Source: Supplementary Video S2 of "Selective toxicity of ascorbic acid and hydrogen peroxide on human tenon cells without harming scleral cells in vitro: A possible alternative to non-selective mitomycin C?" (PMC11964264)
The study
The authors grow primary fibroblasts from the Tenon layer (TFs) and sclera (SFs) of trabeculectomy patients, expose them to compounds in culture, and follow cell viability by live-cell imaging.

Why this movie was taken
It tests mitomycin C (MMC), a drug used in glaucoma surgery, on both cell types in one well. They were seeded separately with a two-chamber insert, then removed, leaving a gap: TFs left, SFs right in each panel. Left panel: 0.04% MMC in HBSS for 5 min, then fresh medium, mimicking use in surgery. Right panel: 0.001% MMC present throughout. Hoechst 33342 labels all nuclei; propidium iodide (PI) labels dead cells. Software outlines mark PI-negative nuclei in yellow and PI-positive nuclei in red. 4X objective; the printed clock runs from 0:00 to 90:00 h (clear only in the right panel). The general methods give 20-min intervals; the interval for this movie is not confirmed. Scale bar 1000 µm.

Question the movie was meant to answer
Do nuclei become PI-positive under each MMC exposure, and if so, when and in which cell population?

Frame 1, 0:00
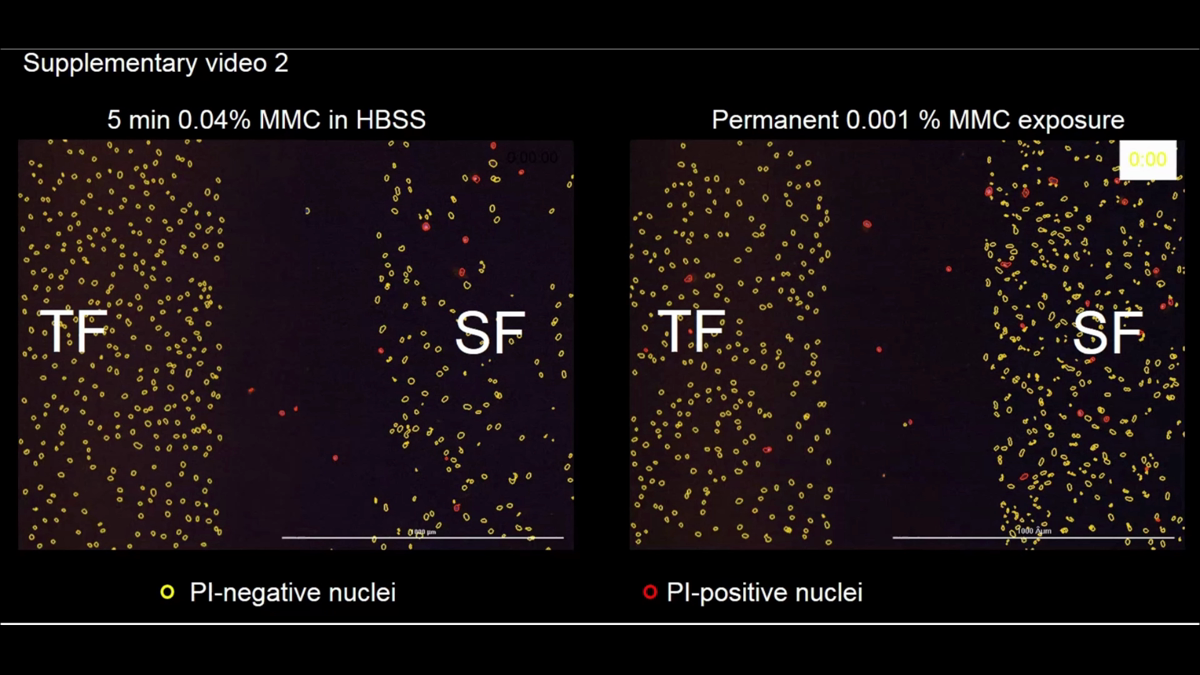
Fibroblasts from two neighbouring tissues of the eye wall face each other across a cell-free gap: Tenon fibroblasts (TFs), from the connective layer that scars after trabeculectomy, and scleral fibroblasts (SFs). Such cells normally spread, migrate and divide to close a gap, the behaviour surgeons use mitomycin C (MMC) to restrain. In other cells, reductases activate MMC inside the cell to an alkylator that crosslinks DNA, stalling replication and transcription; death, if it follows, usually takes hours to days. The experiment compares a brief, concentrated pulse with continuous exposure at a 40-fold lower concentration. PI enters only when the plasma membrane fails, so it reports late death, and a PI-negative nucleus may already carry damaged DNA.

At 0:00 nearly all nuclei in both populations exclude PI, and both fronts still hold the edges left by the insert. A few PI-positive nuclei lie among the SFs, fewer among the TFs under permanent exposure, and several sit isolated in the gap. These cells probably died during seeding, insert removal or medium changes, since crosslink-driven death should not appear this soon. SFs are clearly sparser in the pulse panel than in the permanent one, so later deaths must be judged against each starting population and this baseline.

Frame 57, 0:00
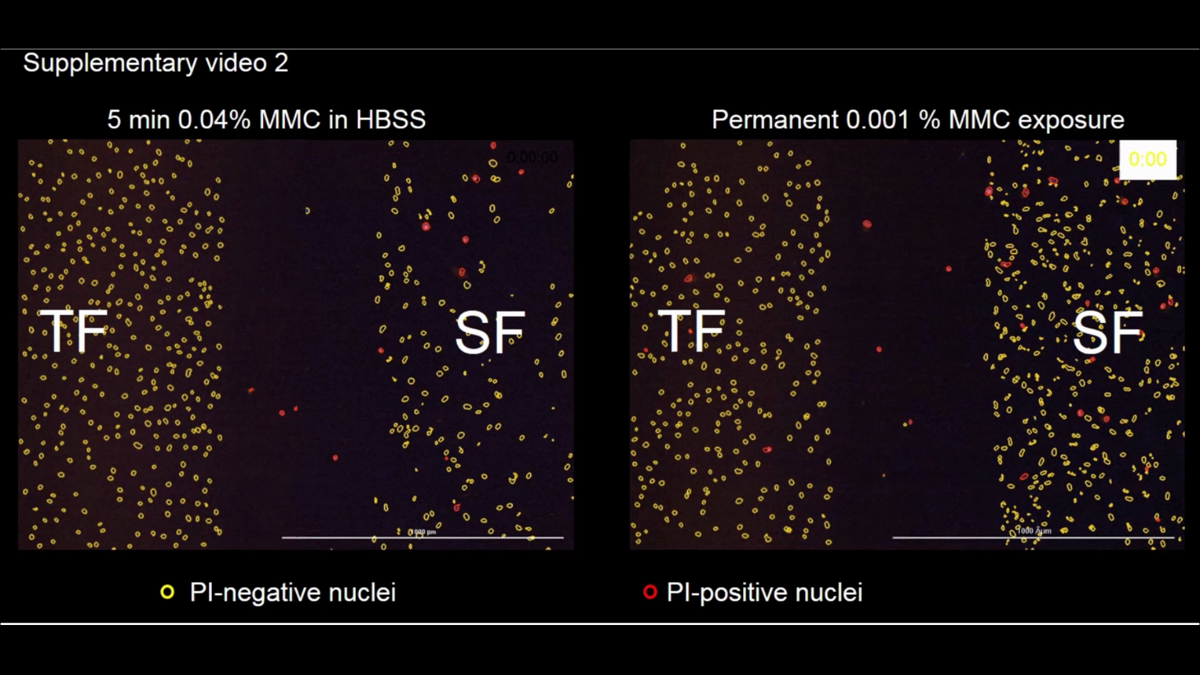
The fibroblasts have not visibly changed, because the movie is still holding its first time point: the clock reads 0:00, and every nucleus keeps its place and PI status. This stillness therefore says nothing about whether TFs or SFs tolerate MMC or have stopped migrating.

The held view does refine the baseline. Under permanent exposure, many PI-negative outlines among the SFs are much smaller and less regular than the oval nuclei around them, while TF nuclei are more uniform. They could be intact nuclei still weakly stained with Hoechst and traced only in part, or fragments and debris from cells lost during seeding; one held time point cannot separate these. The number and size of living SFs at 0:00 are therefore uncertain, and the earlier comparison of SF density between the panels should be read with that caution.

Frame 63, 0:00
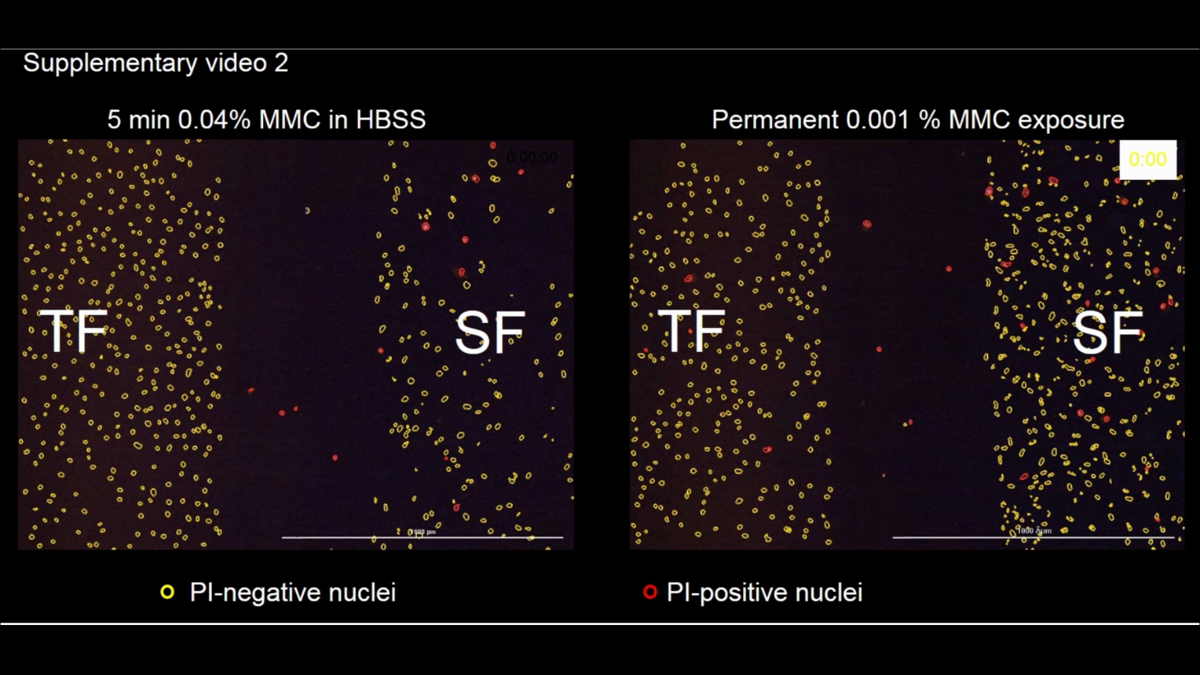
Neither fibroblast population has changed, because the clock still reads 0:00 and the movie is holding its first time point. Every TF and SF nucleus keeps its position and PI status in both panels, so no biological time has passed and the stillness says nothing about MMC tolerance or migration.

One detail of the baseline is worth keeping for later. The gap is almost free of PI-negative nuclei: the pulse panel has a single small, incomplete outline near the middle of the gap, well away from either front, and the permanent panel has a tiny one touching a PI-positive spot, which is probably a fragment of the same dead cell. Intact PI-negative nuclei that later appear in the gap would therefore most likely have migrated in from a front, whereas the PI-positive nuclei already there should not be counted as MMC deaths.

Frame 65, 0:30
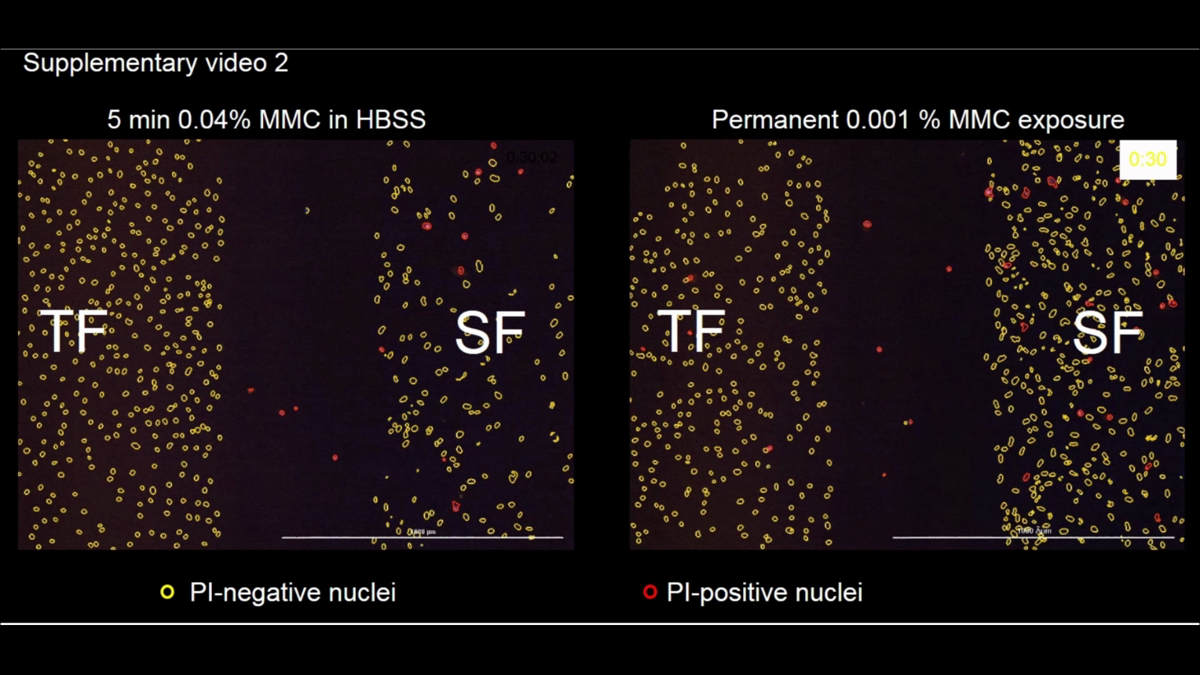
Both fibroblast populations have kept their membranes intact through the first half hour. The PI-positive nuclei are essentially those of the baseline, with no clear wave of new ones in TFs or SFs under either exposure. This fits a DNA crosslinker, whose early damage PI cannot report. Neither front has advanced into the gap, which is unsurprising this early and not yet evidence that MMC blocks migration.

The main change is that outlines fill out in place in all four populations, most of all among SFs under permanent exposure, where many small, broken outlines become full ovals and the median traced area rises from about 330 to 430 µm². Nuclei would not swell or multiply so widely in 30 minutes; more likely Hoechst is still loading into these living cells, or focus has improved, so the software now traces whole nuclei. Most of the small outlines were therefore intact nuclei traced in part. This frame is the better SF baseline, and the rise in traced nuclei should not be read as proliferation.

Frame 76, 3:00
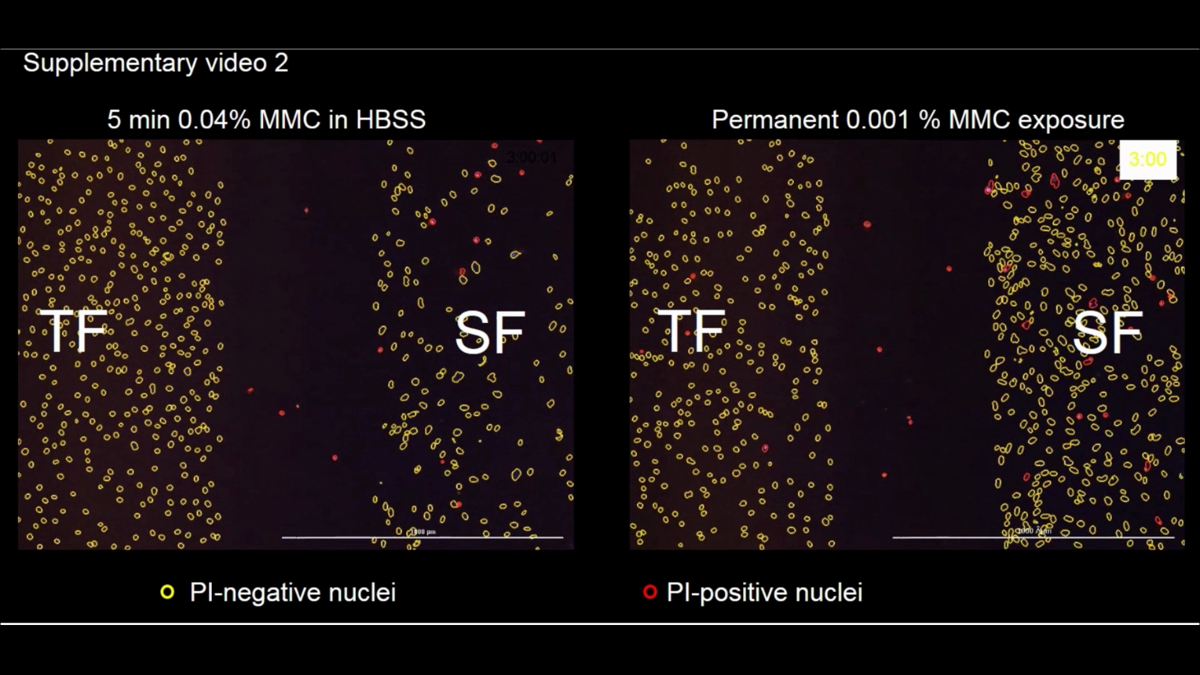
Both fibroblast populations keep their membranes intact through three hours. PI-positive nuclei remain few and mostly match those present at 0:30, with no wave among TFs or SFs under either exposure. MMC may already be crosslinking DNA, but that damage would not open the membrane this soon, so the result does not yet show tolerance.

The clearest conversions are in the gap. The small PI-negative object in the pulse panel becomes PI-positive by 2:00, and the one beside the dead cell under permanent exposure does so by 1:30. Both were small, isolated and abnormal from the start, so they are probably dying cells or fragments left by seeding, finally admitting PI, rather than early MMC deaths.

SF nuclei keep gaining fuller outlines in place, which supports continued Hoechst loading or better tracing over division. Neither front has clearly advanced; fibroblasts often need hours to repolarise after insert removal, so arrest cannot be concluded.

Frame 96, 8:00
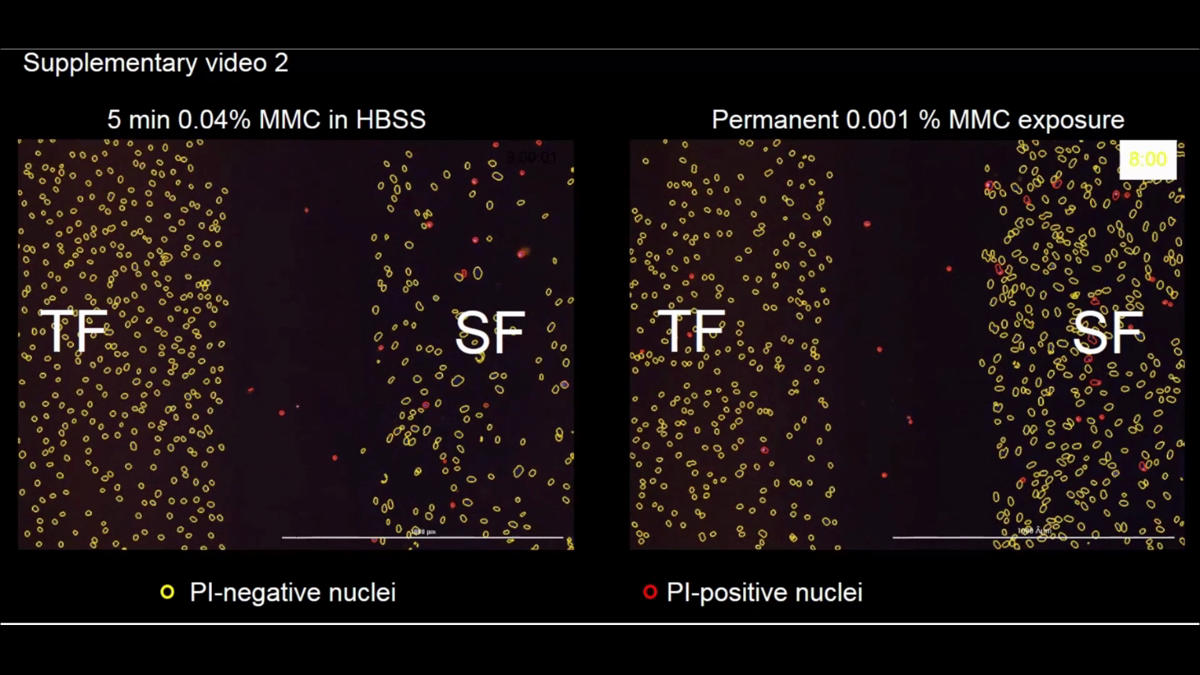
Both fibroblast populations still exclude PI almost everywhere at 8:00, so neither exposure has yet caused a wave of membrane failure. TFs show essentially no new deaths. Among the sparse SFs given the pulse, a small PI-negative object turns strongly PI-positive by 4:30 and stays so, and a few more PI-positive spots appear by 8:00. These are too few to separate early MMC toxicity from delayed losses after seeding and handling.

Under permanent exposure, some SF nuclei gain a PI-positive outline while others lose one, leaving the total little changed. A cell with a ruptured membrane does not recover, so some of these calls probably come from PI-stained debris lying over living nuclei. Only lasting conversions should count as deaths.

Surviving cells remain motile: nuclei shift within both sheets, and the TF front under the pulse has edged forward by roughly a nuclear length at most. DNA crosslinking, if under way, has not immobilised them, but the gap remains open.

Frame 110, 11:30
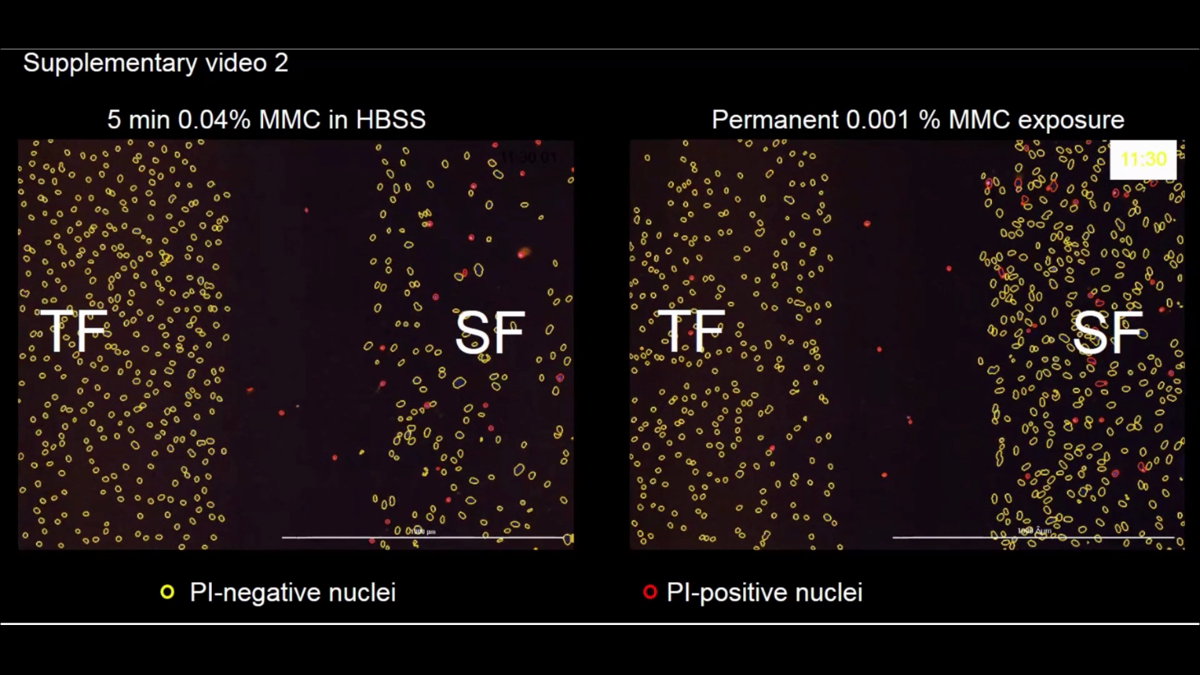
Membrane failure remains scattered at 11:30, and nearly all the new cases are in SFs. Among the sparse pulse-treated SFs, further PI-positive nuclei appear, taking them to roughly one in eight. Under permanent exposure, one SF deep in the sheet takes up PI from about 10:00 and a small PI-positive nucleus appears in the gap-facing half from about 9:00; both are still positive now. Both are better candidates for real deaths than the flickering labels. A third call, on a large elongated nucleus near the upper gap-facing edge from 10:00, is doubtful: the nucleus keeps its living size and shows little PI inside, so stained debris may be lying over it. Clear cases are still few, and ongoing losses from seeding or handling could account for them as well as MMC. TFs show no clear new PI uptake under either exposure.

This timing is compatible with a crosslinker whose lesions may be stalling replication and transcription long before the membrane opens, though neither process is visible here. Nuclei keep shifting within the sheets, so the surviving cells remain motile, but both fronts have advanced very little and the gap stays open. Without an untreated well, that slow advance cannot be blamed on MMC.

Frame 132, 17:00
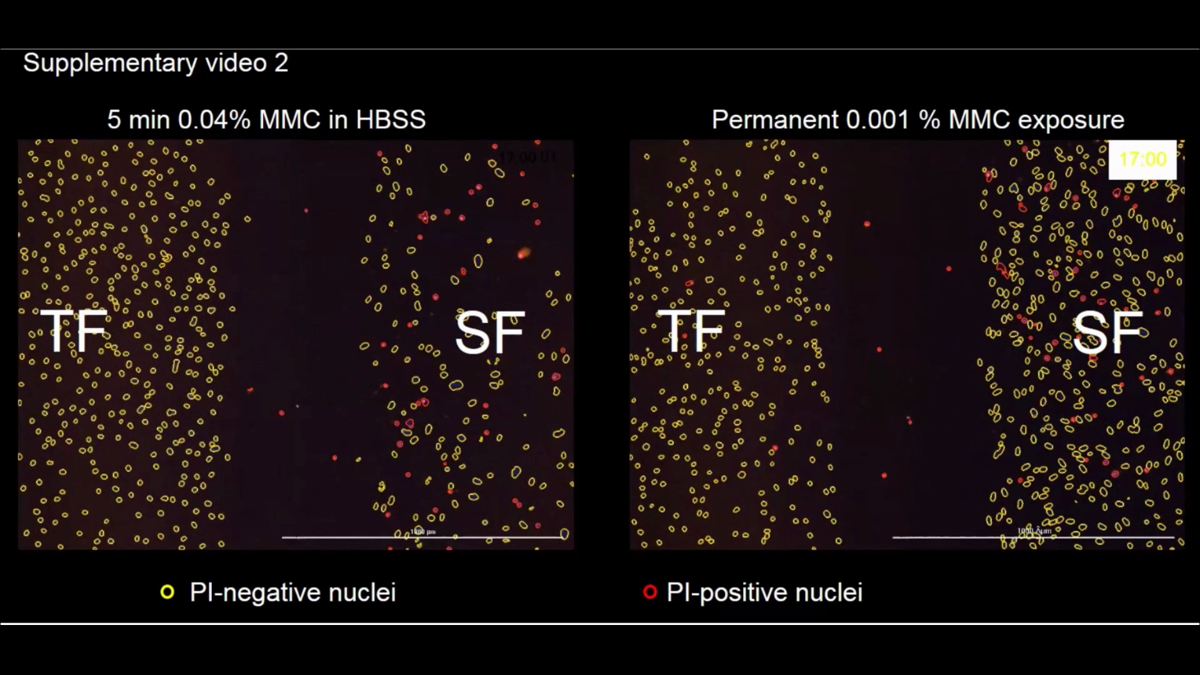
Scleral fibroblasts are now losing membrane integrity at a faster pace, while Tenon fibroblasts show no clear new losses under either exposure. The shift is strongest after the pulse: from about 13:00, PI-positive SFs accumulate, several in the half-sheet near the gap, and by 17:00 they form a sizeable share of this sparse population. Under permanent exposure, new PI-positive SFs appear mainly within the middle of the sheet from about 14:00, but most neighbours still exclude PI.

Because many of these calls persist, this looks like sustained death rather than label flicker. The delay fits MMC crosslinks blocking replication or transcription until cells die, though PI cannot identify the route. SFs may be more drug-sensitive, or simply more fragile after sparse or stressful seeding; without an untreated well, the two cannot be separated.

One PI-negative TF has left the pulse-treated front by about 14:00 and stays in the gap, so at least this cell can still migrate.

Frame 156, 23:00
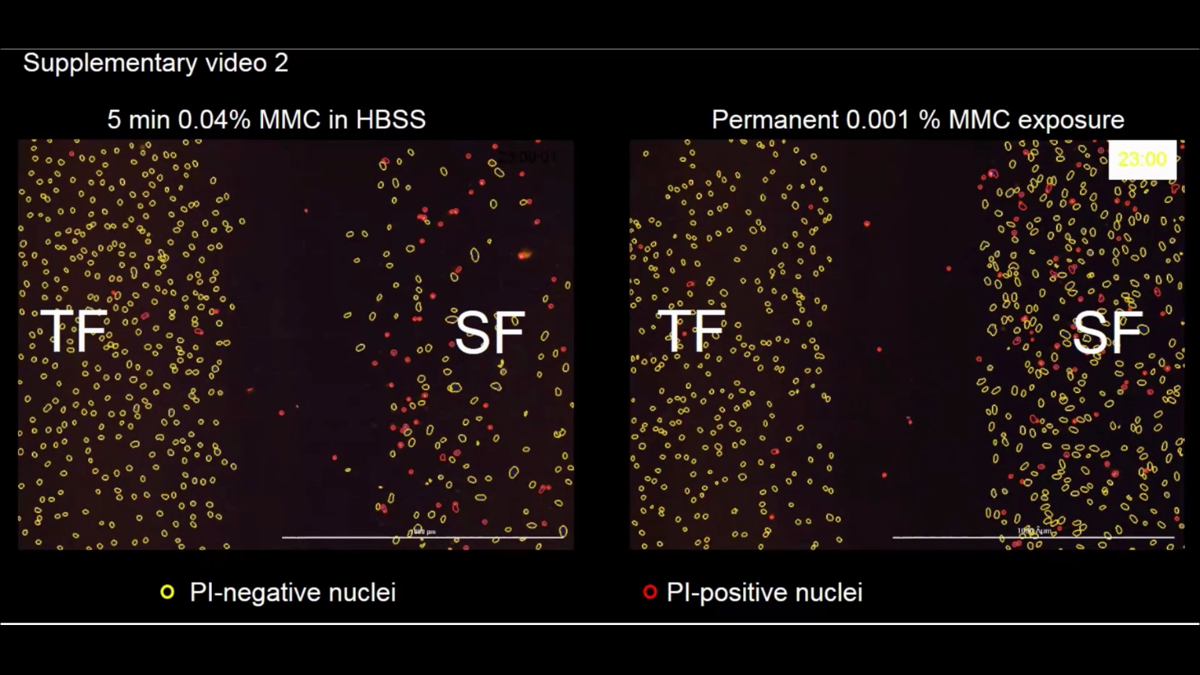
Membrane failure now seems to be reaching the Tenon fibroblasts too. After the pulse, a handful of TFs well inside the sheet become PI-positive from about 21:00, and a few isolated TFs are marked under permanent exposure. Nearly all their neighbours still exclude PI. Losses deep in a dense sheet are harder to blame on damage at the insert edge, and a delayed response to MMC crosslinks is plausible, but these calls are few and recent and must persist.

SFs keep dying gradually under both exposures. Under permanent exposure, deaths remain scattered among living cells, and one at the front turns positive around 22:00. Such staggering could reflect differences in drug activation, repair or cell-cycle stage, none of which is visible here.

Surviving pulse-treated SFs still migrate: several PI-negative nuclei spread from the front into the gap. The stray TF gains no further ground, and the gap stays open.

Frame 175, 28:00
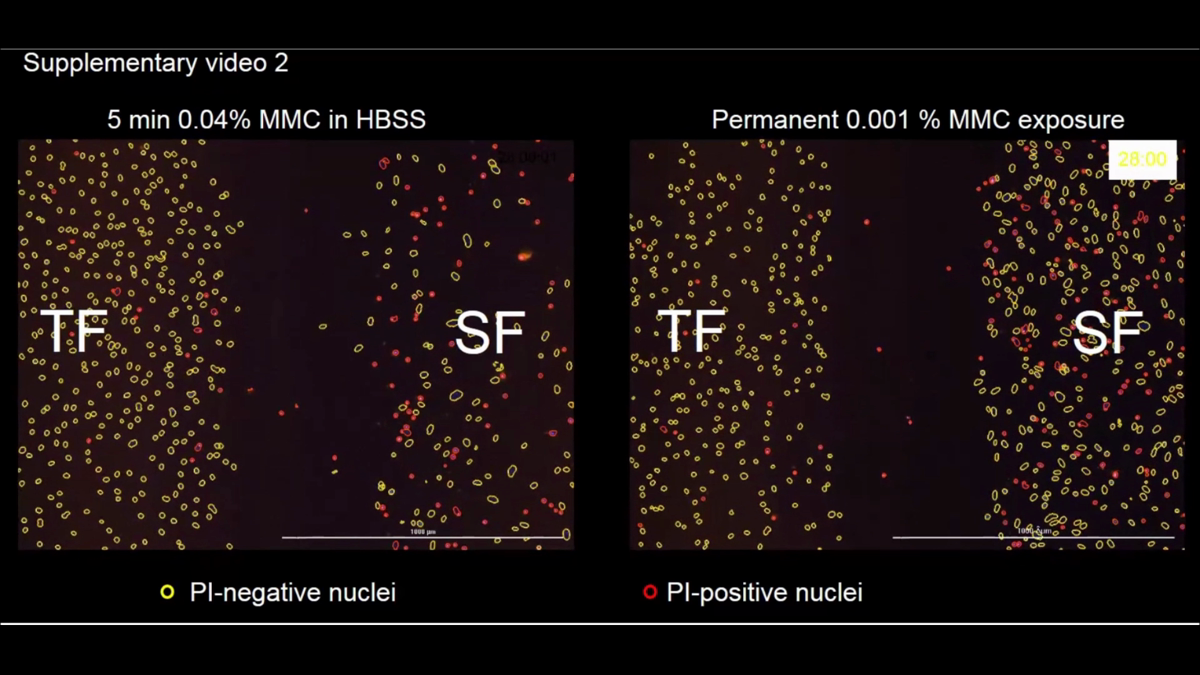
Scleral fibroblasts under permanent exposure are now dying faster. PI-positive nuclei rise from about one in six at 23:00 to over a quarter at 28:00, spread through the sheet with somewhat more in its middle and gap-facing half. The lasting positives are compact and round, a little over half the area of the larger living ovals, so their chromatin has probably condensed during dying, as happens in apoptosis before the membrane fails. Large, irregular positive outlines that come and go probably merge a dead cell with a living neighbour.

Pulse-treated SFs keep dying too and are further along: about 29% were PI-positive at 23:00 and 38% are now, so a five-minute pulse is killing SFs no later than continuous exposure does. One survivor crawls well beyond the SF front into the gap, so it can still migrate despite any DNA damage.

TFs lag behind. Small numbers of PI-positive nuclei remain within both sheets and increase slightly, to about 5%, which supports real but limited TF death. Since PI-positive SFs rise under both exposures, SF fragility remains a possible explanation alongside MMC sensitivity.

